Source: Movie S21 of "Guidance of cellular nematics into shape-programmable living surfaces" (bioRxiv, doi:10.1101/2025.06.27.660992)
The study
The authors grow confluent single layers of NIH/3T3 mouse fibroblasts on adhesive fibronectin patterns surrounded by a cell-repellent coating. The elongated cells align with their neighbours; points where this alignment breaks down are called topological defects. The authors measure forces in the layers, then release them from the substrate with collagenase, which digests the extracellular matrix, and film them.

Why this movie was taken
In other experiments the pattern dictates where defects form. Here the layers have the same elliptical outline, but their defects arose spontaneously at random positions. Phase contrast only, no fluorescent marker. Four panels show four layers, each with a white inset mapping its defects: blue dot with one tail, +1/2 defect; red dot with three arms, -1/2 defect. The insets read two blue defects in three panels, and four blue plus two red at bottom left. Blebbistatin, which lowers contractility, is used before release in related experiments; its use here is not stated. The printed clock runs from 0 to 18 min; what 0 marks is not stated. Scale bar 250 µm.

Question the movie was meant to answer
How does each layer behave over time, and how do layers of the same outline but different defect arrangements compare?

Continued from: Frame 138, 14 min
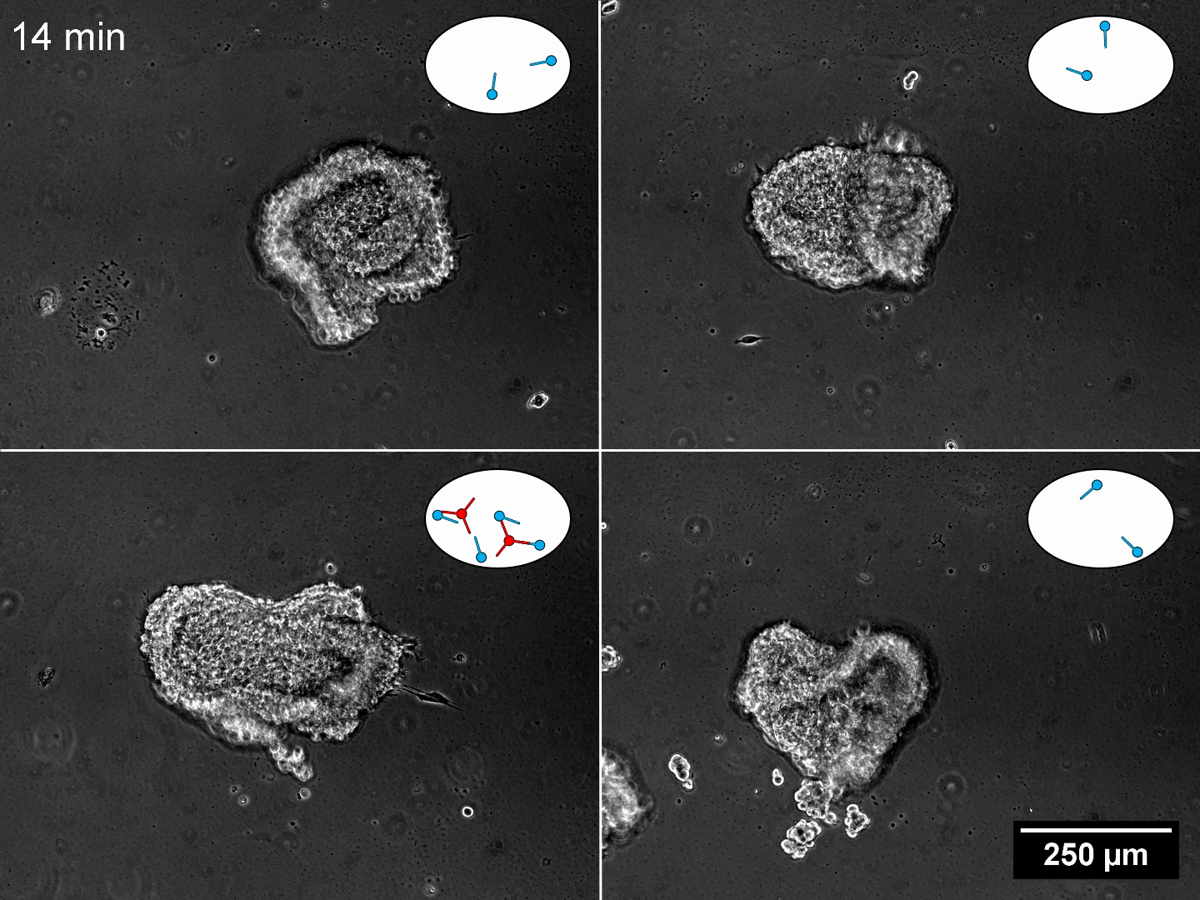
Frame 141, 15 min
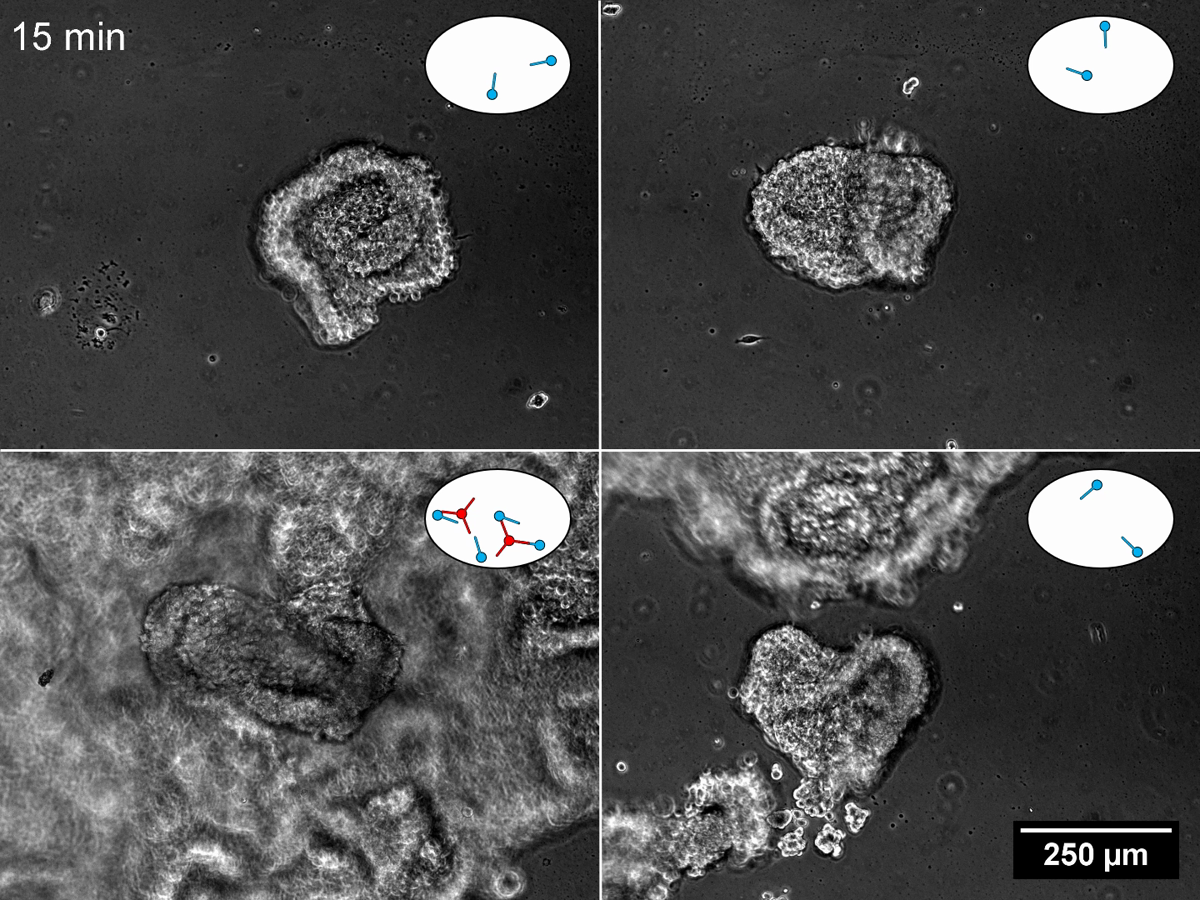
The four sheets hold their shapes, so residual contraction and the resistance of folded tissue still look nearly balanced. The two upper sheets show no clear change over roughly 20 seconds.

The main event comes from outside: a crumpled tissue, at least as wide as the roughly 1 mm field, moves over the six-defect sheet, and two others approach the heart-shaped one. So fast an arrival points to fluid drift rather than crawling. These tissues are probably larger cell layers that collagenase freed elsewhere; their ridges and cohesion suggest that they also contracted and buckled while cell contacts and undigested matrix held them together.

Beneath the drifting tissue, the six-defect sheet keeps its position and waist. Its darkening is an optical effect of the overlying cells, and its strands are hidden, so tethering cannot be checked. The heart keeps its lobes and dip and shifts by no more than about 5 µm. Its crease looks sharper again without any change of outline, which favours focus or lighting over refolding.

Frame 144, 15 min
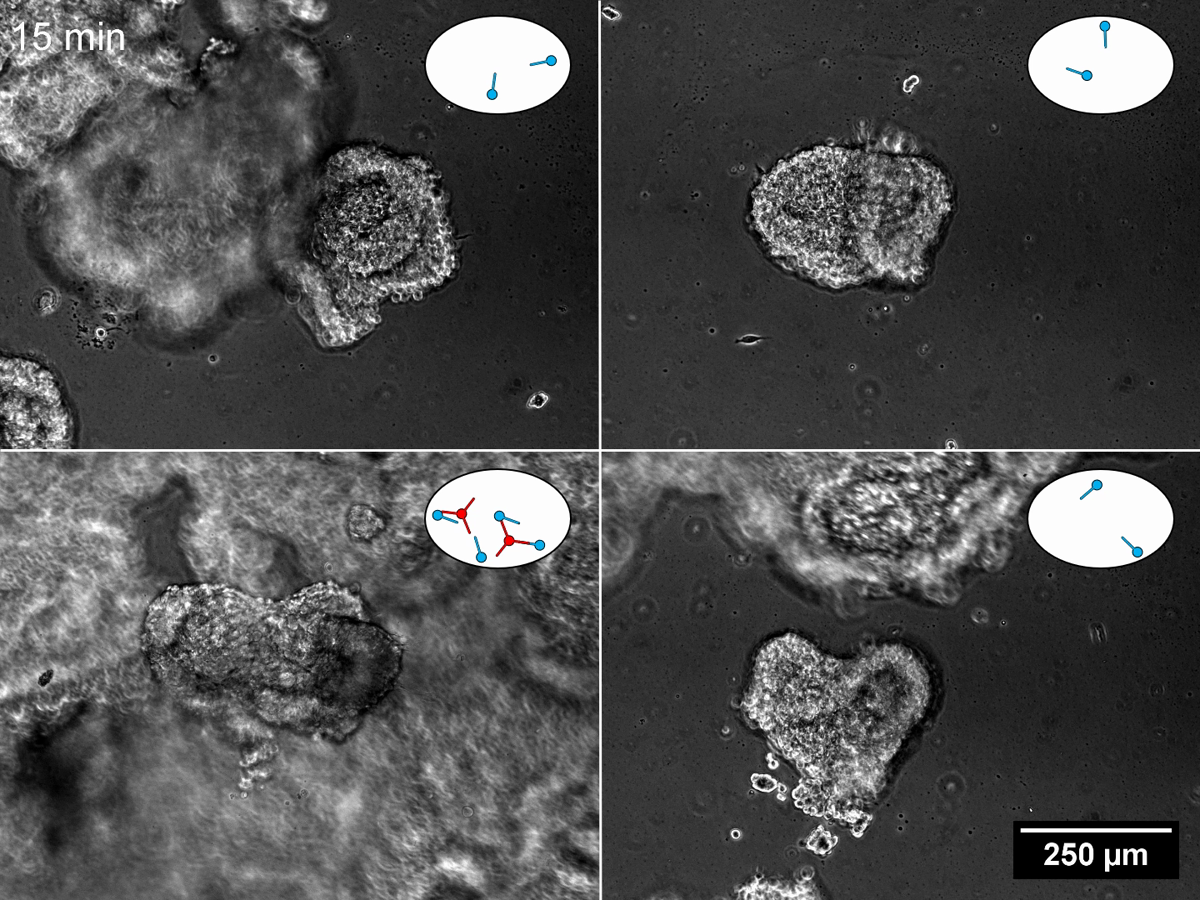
The four sheets keep their folded shapes, so residual contraction still looks nearly balanced by tissue resistance, but the heart-shaped sheet has begun to lose its hold. Both its lobes slide together by roughly 13 µm toward its tip while specks on the substrate beside it stay put, so the whole sheet is moving rather than contracting. Its last matrix contacts are probably slipping under the flow. The sheet with a central +1/2 defect, which has no tissue drifting beside it, shows no visible change.

Other freed tissues keep moving. A large one slides up against the upper-left sheet and hides one flank, yet that sheet's exposed margins and its protruding corner stay within about 5 µm. The passing tissue neither drags it along nor visibly unfolds it; residual attachment, or flow passing above the sheet, could explain this. Over the six-defect sheet, the drifting tissue shifts, but the sheet keeps its position and waist. Its strands remain unverifiable.

One tissue near the heart's tip moves away. Some loose cell clusters rearrange while others remain at the tip, suggesting uneven, weak attachment or simple lodging. The crease looks fainter again while the lobes persist, supporting an imaging effect rather than refolding.

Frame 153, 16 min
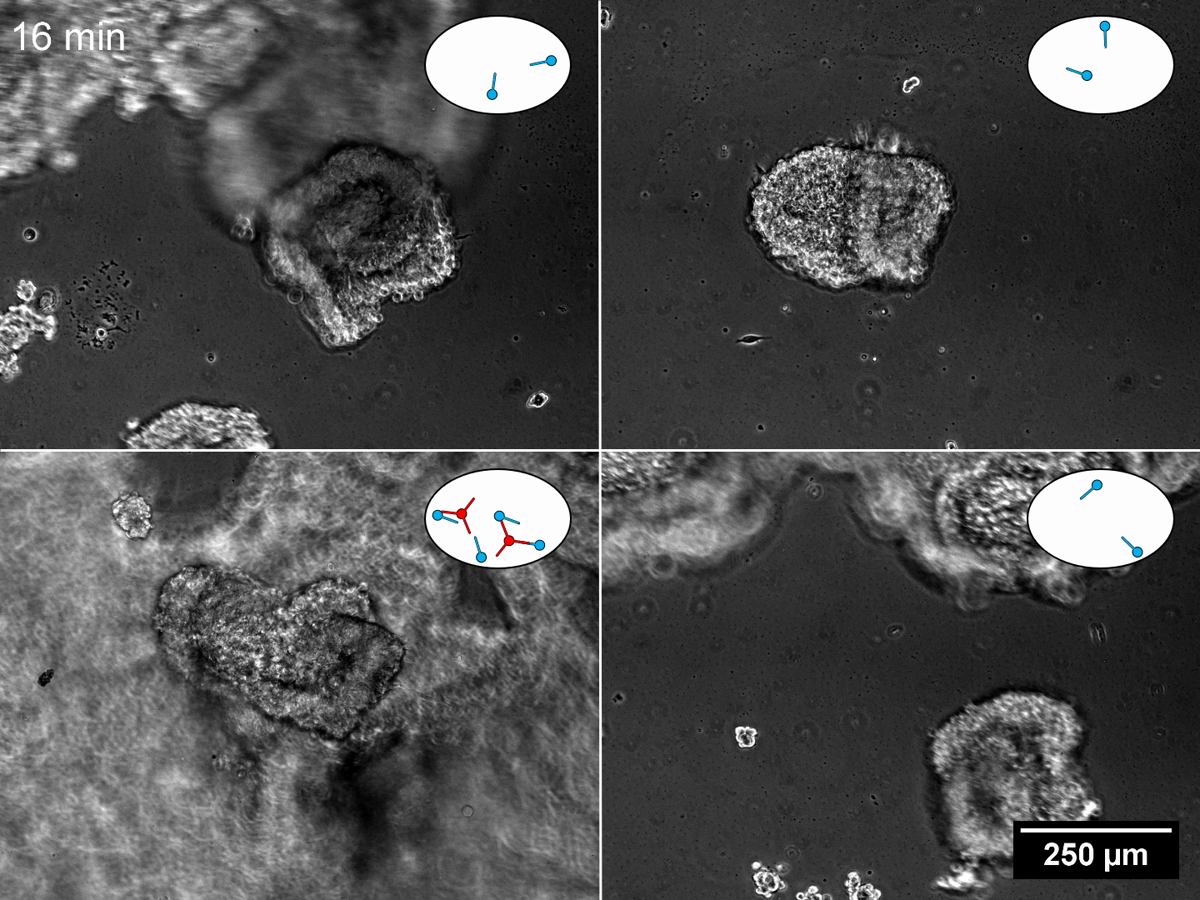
The heart-shaped sheet has now lost whatever held it in place. Its slide speeds up over about 40 seconds, with one lobe moving farther than the other so that it turns, and then a tissue that is probably the same sheet lies some 250–300 µm away, far too fast for crawling. The tissue drifting above it is displaced in the same direction at that moment, so bulk fluid flow is the likely driver once the last matrix contacts fail. Its new outline no longer looks like a heart, but rotation and partial concealment mean this need not be new contraction. Most cell clusters at its tip separate from it, so they were probably lodged there or weakly stuck.

The six-defect sheet swings one end by about 30–40 µm while the other stays nearly fixed, keeping its waist. Pivoting without clear shortening suggests residual anchorage near the fixed end, with flow or the drifting tissue pushing the free end.

The upper-left sheet's flank reappears unaltered before the same freed tissue overlaps it again, so contact did not reshape it. The sheet with a central +1/2 defect remains unchanged. Motion is now mostly transport, adding little evidence about defects.

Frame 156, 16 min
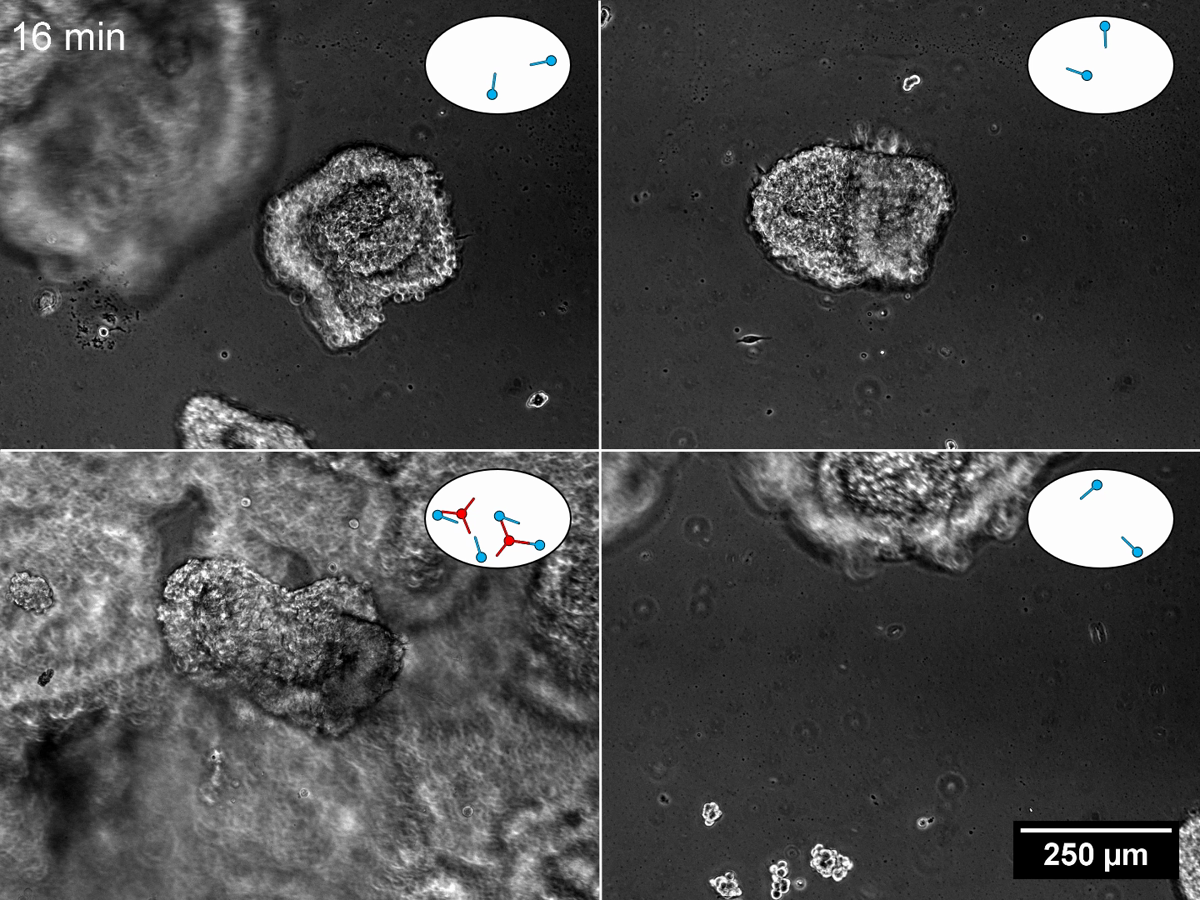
Release of the heart-shaped sheet is now complete: it has been carried out of view, although the tissue just entering beside the scale bar could be part of it. The substrate it leaves looks bare except for cell clusters near where its tip lay. Those clusters are displaced and regrouped by tens of micrometres, so they are probably moving in the same flow or only weakly stuck.

The freed tissues swing back: the one over the six-defect sheet returns to within about 20 µm of where it lay before its last large shift. The fluid therefore moves to and fro rather than streaming one way. The same swing uncovers the upper-left sheet, whose protruding corner and curved inner ridge are intact. Contact left no visible lasting deformation, and something, probably residual matrix adhesion, still holds that sheet in place.

The six-defect sheet does not swing back with the tissue; one end moves only about 10–15 µm further, and its waist persists. A sharp curved edge bounds a darker area at its other end. It lies where an arched fold formed in the first minutes, so it is probably that fold, seen more clearly against the overlying tissue. The sheet with a central +1/2 defect is unchanged.

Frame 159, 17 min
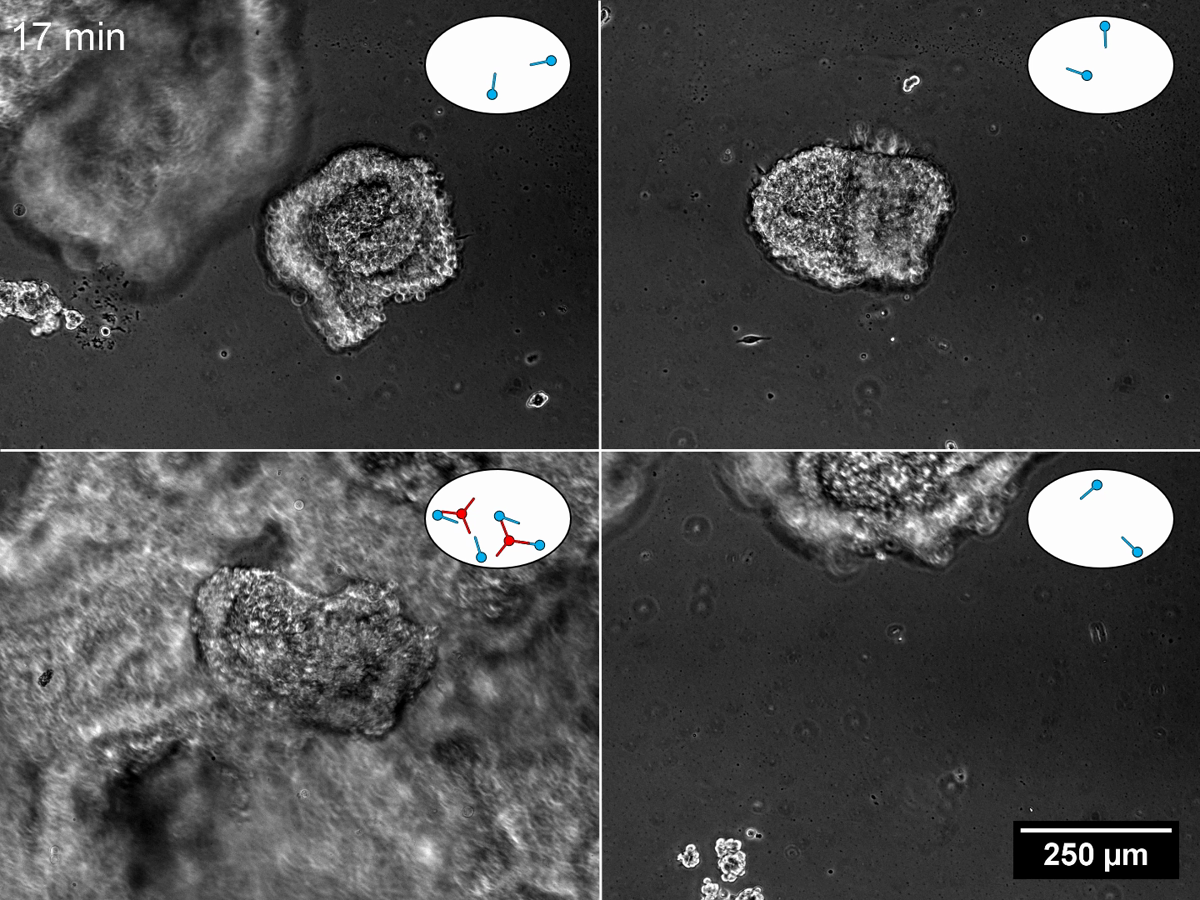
The six-defect sheet is now being carried along as a whole, so its residual anchorage has probably failed or begun to slip. Both ends shift the same way by roughly 50 µm, whereas earlier one end swung while the other stayed nearly fixed; a dark particle beside it stays put. Its length hardly changes and its waist persists, which points to transport by flow or by the drifting tissue rather than fresh contraction. The waist is therefore probably not held open by a tether.

The fold edge around its darker end fades into a more even texture as the sheet moves. A change of focus or tilt explains this better than unfolding, since the outline of that end is unchanged.

The upper-left sheet keeps its corner as freed tissue drifts closer, and the sheet with a central +1/2 defect is unchanged; both probably retain some attachment. The cell clusters left by the heart-shaped sheet have shifted and regrouped again, supporting weak attachment and flow.

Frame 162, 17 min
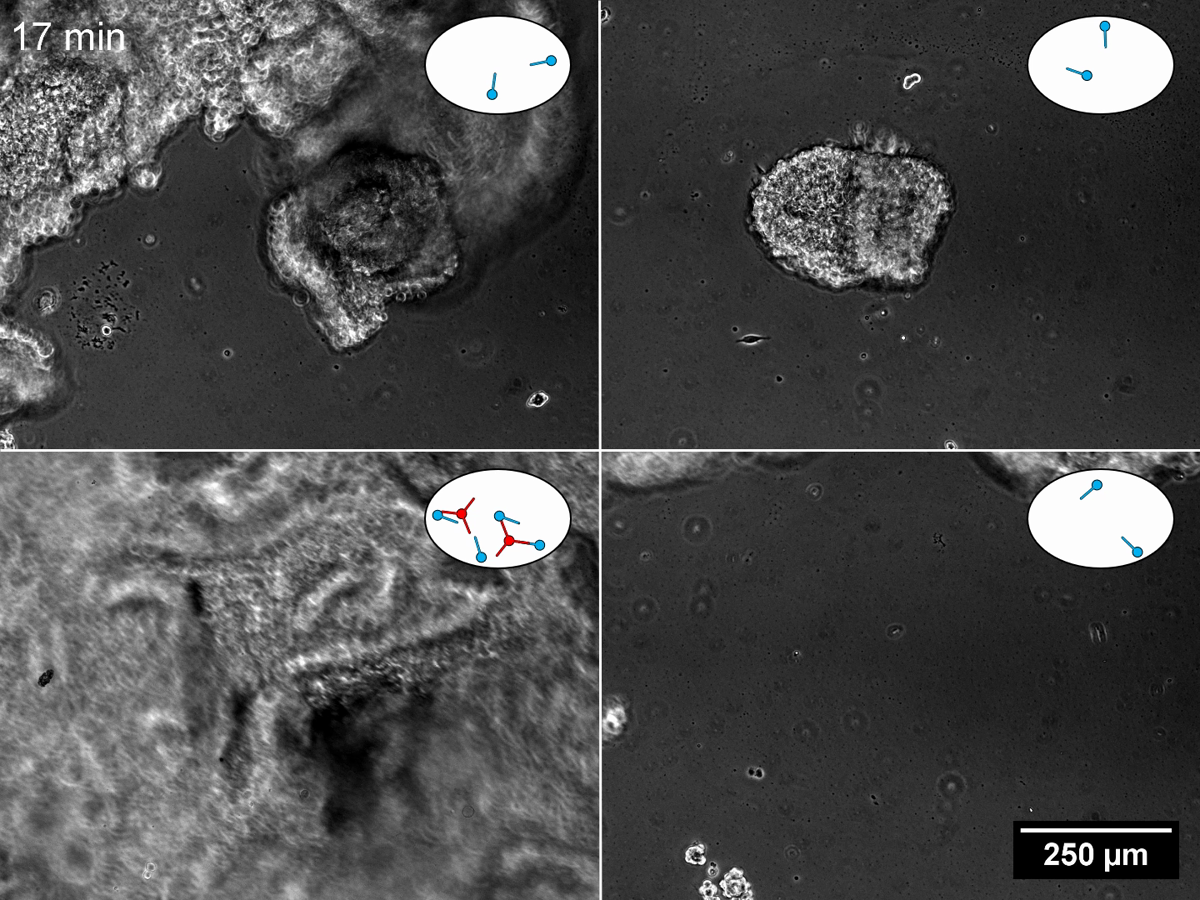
The six-defect sheet has now probably lost its last hold on the substrate and been carried out of view. Its outline and waist, visible through the overlying tissue until now, are gone, while the dark particle beside it stays put. A ridge in the drifting tissue moves roughly 350 µm, so flow or drag from that tissue fits better than crawling or fresh contraction, although thicker tissue could still be hiding the sheet. The drifting tissue shows sharp ridges and narrow dark furrows, probably folds in a contracted cell layer; they are not the sheet's own defect-related folds.

The upper-left sheet stays in place with its corner intact as the freed tissue swings back over it, bringing a sharper, more crumpled part with it, suggesting that this sheet's residual anchorage is stronger. The sheet with a central +1/2 defect is unchanged.

Flow keeps clearing the heart-shaped sheet's site, where the large tissue has mostly left and the cell clusters regroup. The order of loss probably reflects adhesion and local flow, so it says little about defects.

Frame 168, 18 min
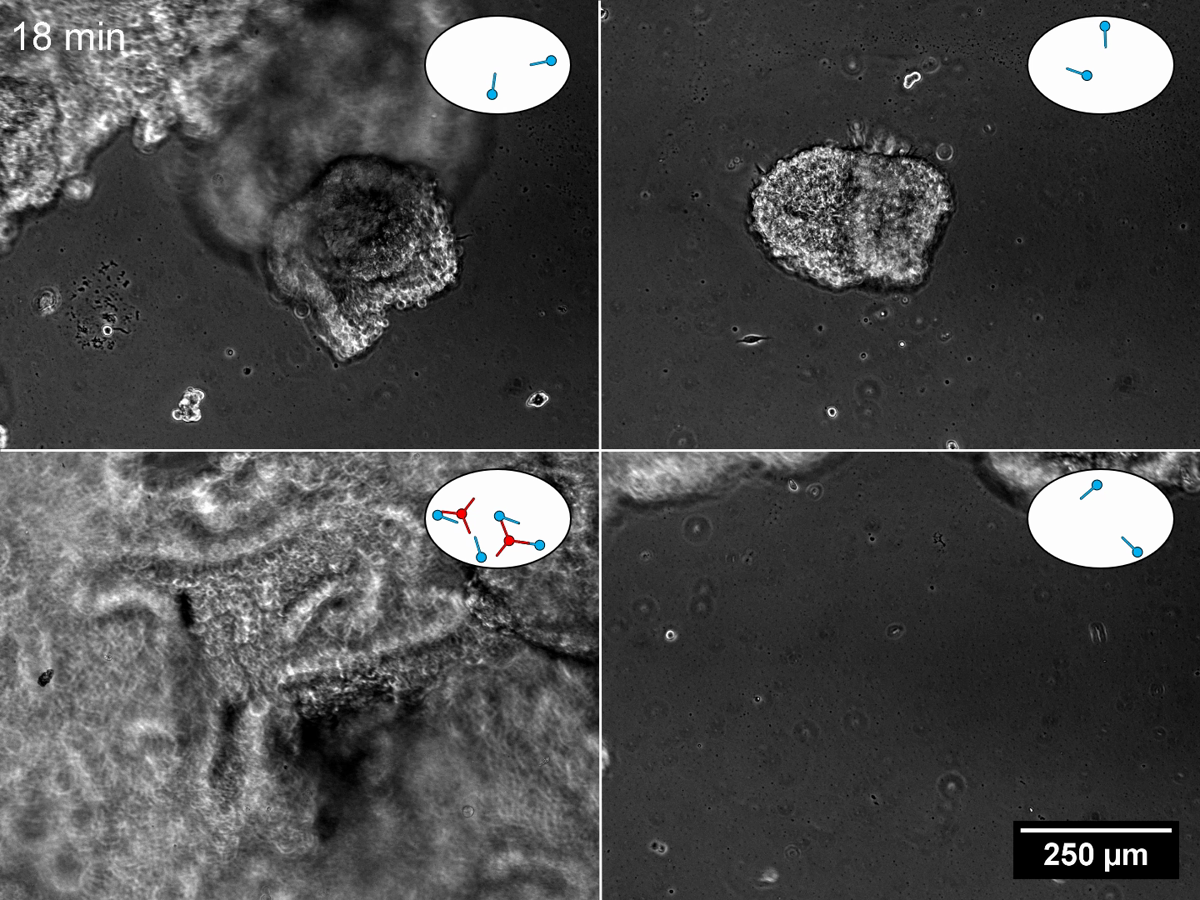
Freed tissues and fluid flow now drive nearly all the motion, and the last firmly placed sheets begin to differ. The upper-left sheet, with drifting tissue overlapping one flank, shifts as a whole by about 10–15 µm. Its corner and opposite margin move together while marks on the substrate beside it stay put, so its residual attachment is probably slipping or stretching, and the firm anchorage I inferred earlier was overstated. Its corner persists, so this is displacement rather than new contraction. The sheet with a central +1/2 defect is unchanged, fold included, and has no tissue pushing on it.

The six-defect sheet does not reappear. The tissue over its site swings some 50 µm one way and most of the way back, ending about 25 µm from where it was with its ridges intact, which again fits fluid moving to and fro. Flow has carried the remaining large cell clusters away from the heart-shaped sheet's site.

Overall, sheets of the same outline contracted quickly, then folded differently. Defects may have guided some folds, but uneven detachment remains a competing cause, and late drift says little about either.

